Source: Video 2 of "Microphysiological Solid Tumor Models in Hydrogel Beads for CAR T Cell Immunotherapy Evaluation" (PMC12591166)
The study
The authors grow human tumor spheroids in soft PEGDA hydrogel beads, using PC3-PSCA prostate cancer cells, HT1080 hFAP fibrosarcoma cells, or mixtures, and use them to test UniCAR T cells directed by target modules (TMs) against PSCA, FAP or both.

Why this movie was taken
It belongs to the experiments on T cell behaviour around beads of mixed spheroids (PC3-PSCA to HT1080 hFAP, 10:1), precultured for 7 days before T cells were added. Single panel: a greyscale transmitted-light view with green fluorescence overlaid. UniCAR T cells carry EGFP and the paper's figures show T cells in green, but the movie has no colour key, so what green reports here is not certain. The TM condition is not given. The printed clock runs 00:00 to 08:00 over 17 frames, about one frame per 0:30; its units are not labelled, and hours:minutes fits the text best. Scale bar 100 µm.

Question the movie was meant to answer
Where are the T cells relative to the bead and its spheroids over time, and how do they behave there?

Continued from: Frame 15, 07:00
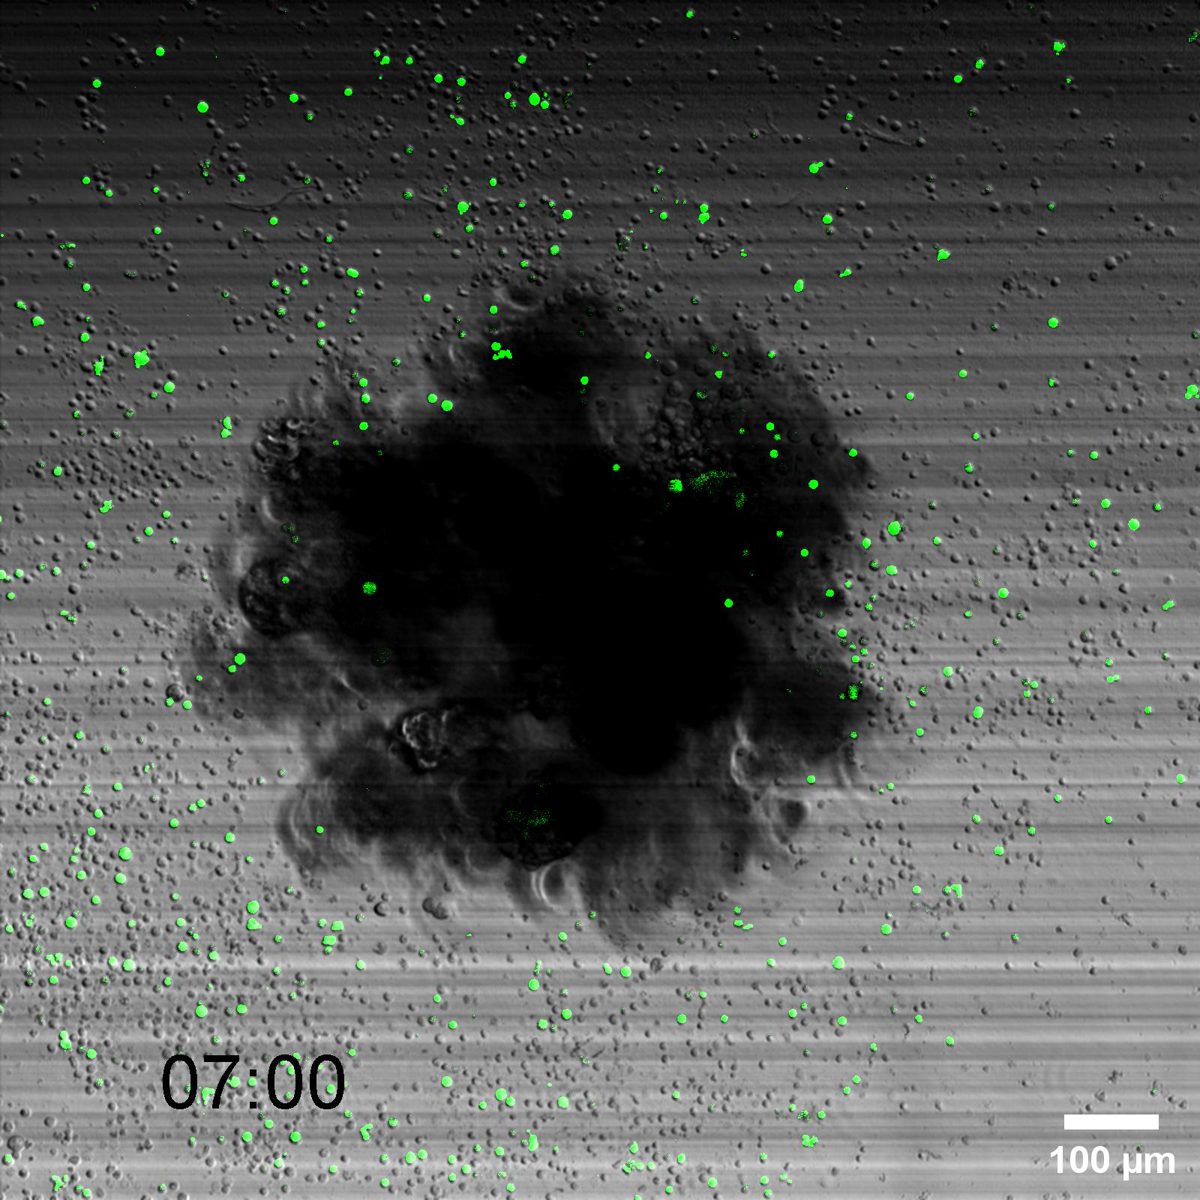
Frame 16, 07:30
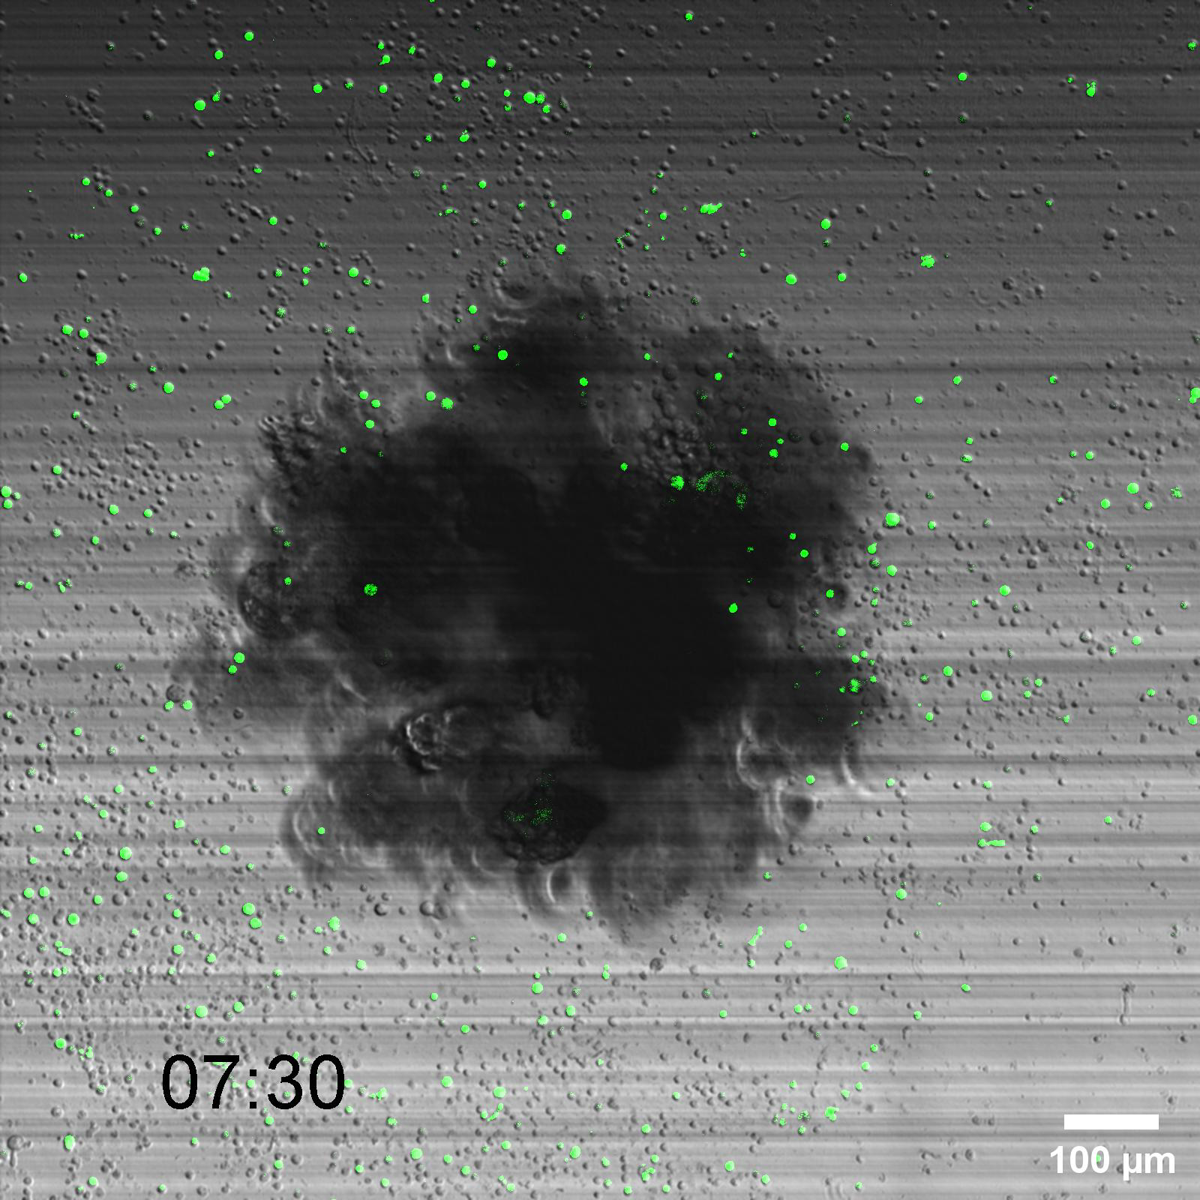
One encounter on the upper spheroids has dissolved while another has outlasted it. Where the second searching cell had met its stationary neighbor, there is now one round cell and a smaller object about 30 µm away, so that contact was brief, unless one partner left focus. The bright cell and its neighbor near the upper left edge, by contrast, have hardly moved and still lie about 17 µm apart, center to center, half an hour after coming side by side. That fits a longer pause for a cell that had searched over much of the upper tumor, whether at a shared target, in T cell-T cell contact or as it loses motility. At the left margin, the older pair also still holds.

At the lower right margin, the grainy signal and several neighbors persist, favoring retention over passing drift, whether by adhesion, trapping or death. A cell at that lobe's edge is gone, with fine points nearby; it may have moved, left focus or broken up. A bright cell over the right spheroid has also left its place, while another shifted about 15 µm.

Fluorescent objects continue to decline across the field. The bead shows no clear breakdown.

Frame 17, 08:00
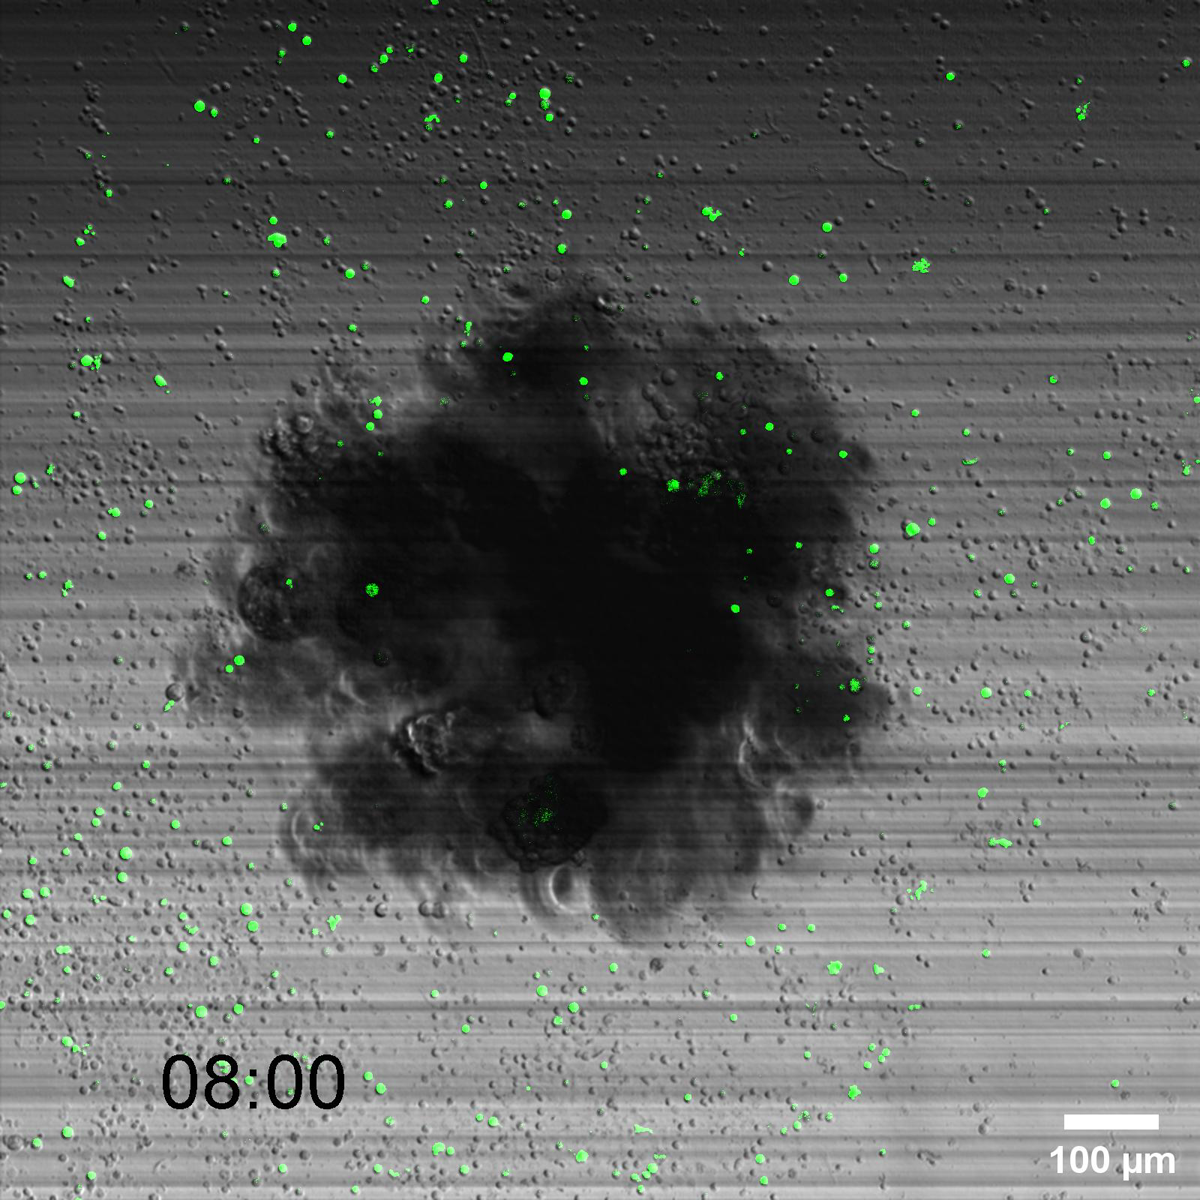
Fluorescent cells on the tumor now separate into ones that stay and ones that turn over. The bright searching cell and its neighbor at the upper left edge are gone, with only a faint signal near their former position, so their association lasted about half an hour to an hour, unless they moved out of focus. Somewhat higher on the same edge, a tight group of about three fluorescent objects has formed. The cell left from the other dissolved pair has stayed in place. The most durable contact is at the left margin, where two fluorescent cells have been together since about 03:30, if neither was exchanged.

At the lower right margin, the grainy cell holds its place with a more ragged outline, but a round cell that had stayed put for about two hours has gone. Protrusions from an adherent T cell or blebbing during death could both explain the ragged outline. The right spheroid's compact object and the left spheroid's spot are essentially fixed.

Over the eight hours, cells in focus rose by about 60% to a peak near 05:00 and then fell slightly, close to the bead and far from it alike. Fluorescent objects peaked near 500 and are now about 320. Some presumed T cells moved over the tumor and paused or stayed, but selective accumulation and infiltration were not demonstrated. The bead ends largely intact, so any killing was local, hidden by opacity, or still to come.

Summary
UniCAR T cells kill only when a target module links them to antigen on tumor cells (shown for PSCA in PMC5458214). Here, seven-day prostate cancer-fibrosarcoma spheroids sit in a soft hydrogel bead among hundreds of free cells, most likely T cells. Free cells in focus rose about 60% from 00:00 to 05:00, near and far from the bead alike and densest in one part of the medium, so settling or flow probably adds to crawling. Fluorescent objects rose from one at 00:00 to about 150-175 by 01:00 and about 500 by 04:30 to 05:30, then fell to about 320 by 08:00. They were never much more than a fifth of the cells, and more of them held still late than early. Three overlay the upper spheroids at 01:00 and about ten by 02:00. One probable T cell there moved, nearly stopped around 04:00, was carried by a shift of the bead at 04:30 and crawled again by 05:00, at net speeds mostly near 1-2 µm/min. Other signals stayed in place. The bead kept its outline, so no large-scale killing was visible, although rounded bodies up to about 25 µm wide stood out on the right spheroid by 02:00.

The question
The movie answers this partly. Presumed T cells surround the bead throughout (00:00 to 08:00), and fluorescent cells overlie the spheroids from 01:00 onward, clearly by 02:00. Some behave as if searching, turning, pausing and resuming (02:00 to 06:30), although identity across half-hour gaps is inferred. Others stay nearly fixed. Pairs on the upper spheroids form and dissolve (07:00 to 08:00), whereas one at the left margin holds from 03:30 to the end. A single projected view of opaque tumor does not show whether cells lie on the bead, inside the hydrogel or within spheroids. Selective accumulation, infiltration, tumor contact and killing are not established, and without the module condition or a color key, antigen-specific behavior cannot be judged.

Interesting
1. Only a minority of presumed T cells fluoresce; the fluorescent share climbs to nearly a fifth by 02:00, then stays roughly level before falling late. Motile cells suggest EGFP in some; ragged ones suggest death or debris. The early rise outpaces the increase in cells, but display scaling could contribute. Confidence in a biological increase is low; the later counts mostly follow how many cells are in focus. Test with a fixed-exposure EGFP channel, a separate death dye and flow cytometry of the input cells.

2. Grainy patches persist on the right spheroid from 02:00 and on a lower spheroid from 04:30, both through 08:00; the right one lies beside the rounded bodies. They could be T cells deep in the tumor, their light scattered, or local tumor death. Persistence is fairly certain, the cause is not, because the bead's shift at 04:30 also changed what was in view. Test by clearing beads for confocal imaging with CD3 and cleaved caspase-3 staining.

3. Two fluorescent cells at the left margin stay together from 03:30 to 08:00, while upper-spheroid pairs last about an hour or less. The long pairing could mean T cells sharing a target, adhesion to each other, or stuck cells, although one partner changed shape until about 05:00. Confidence that the pair persists is fairly high, in its meaning low. Test with 30-second three-dimensional imaging, labelled tumor cells and a calcium reporter, with and without each module.

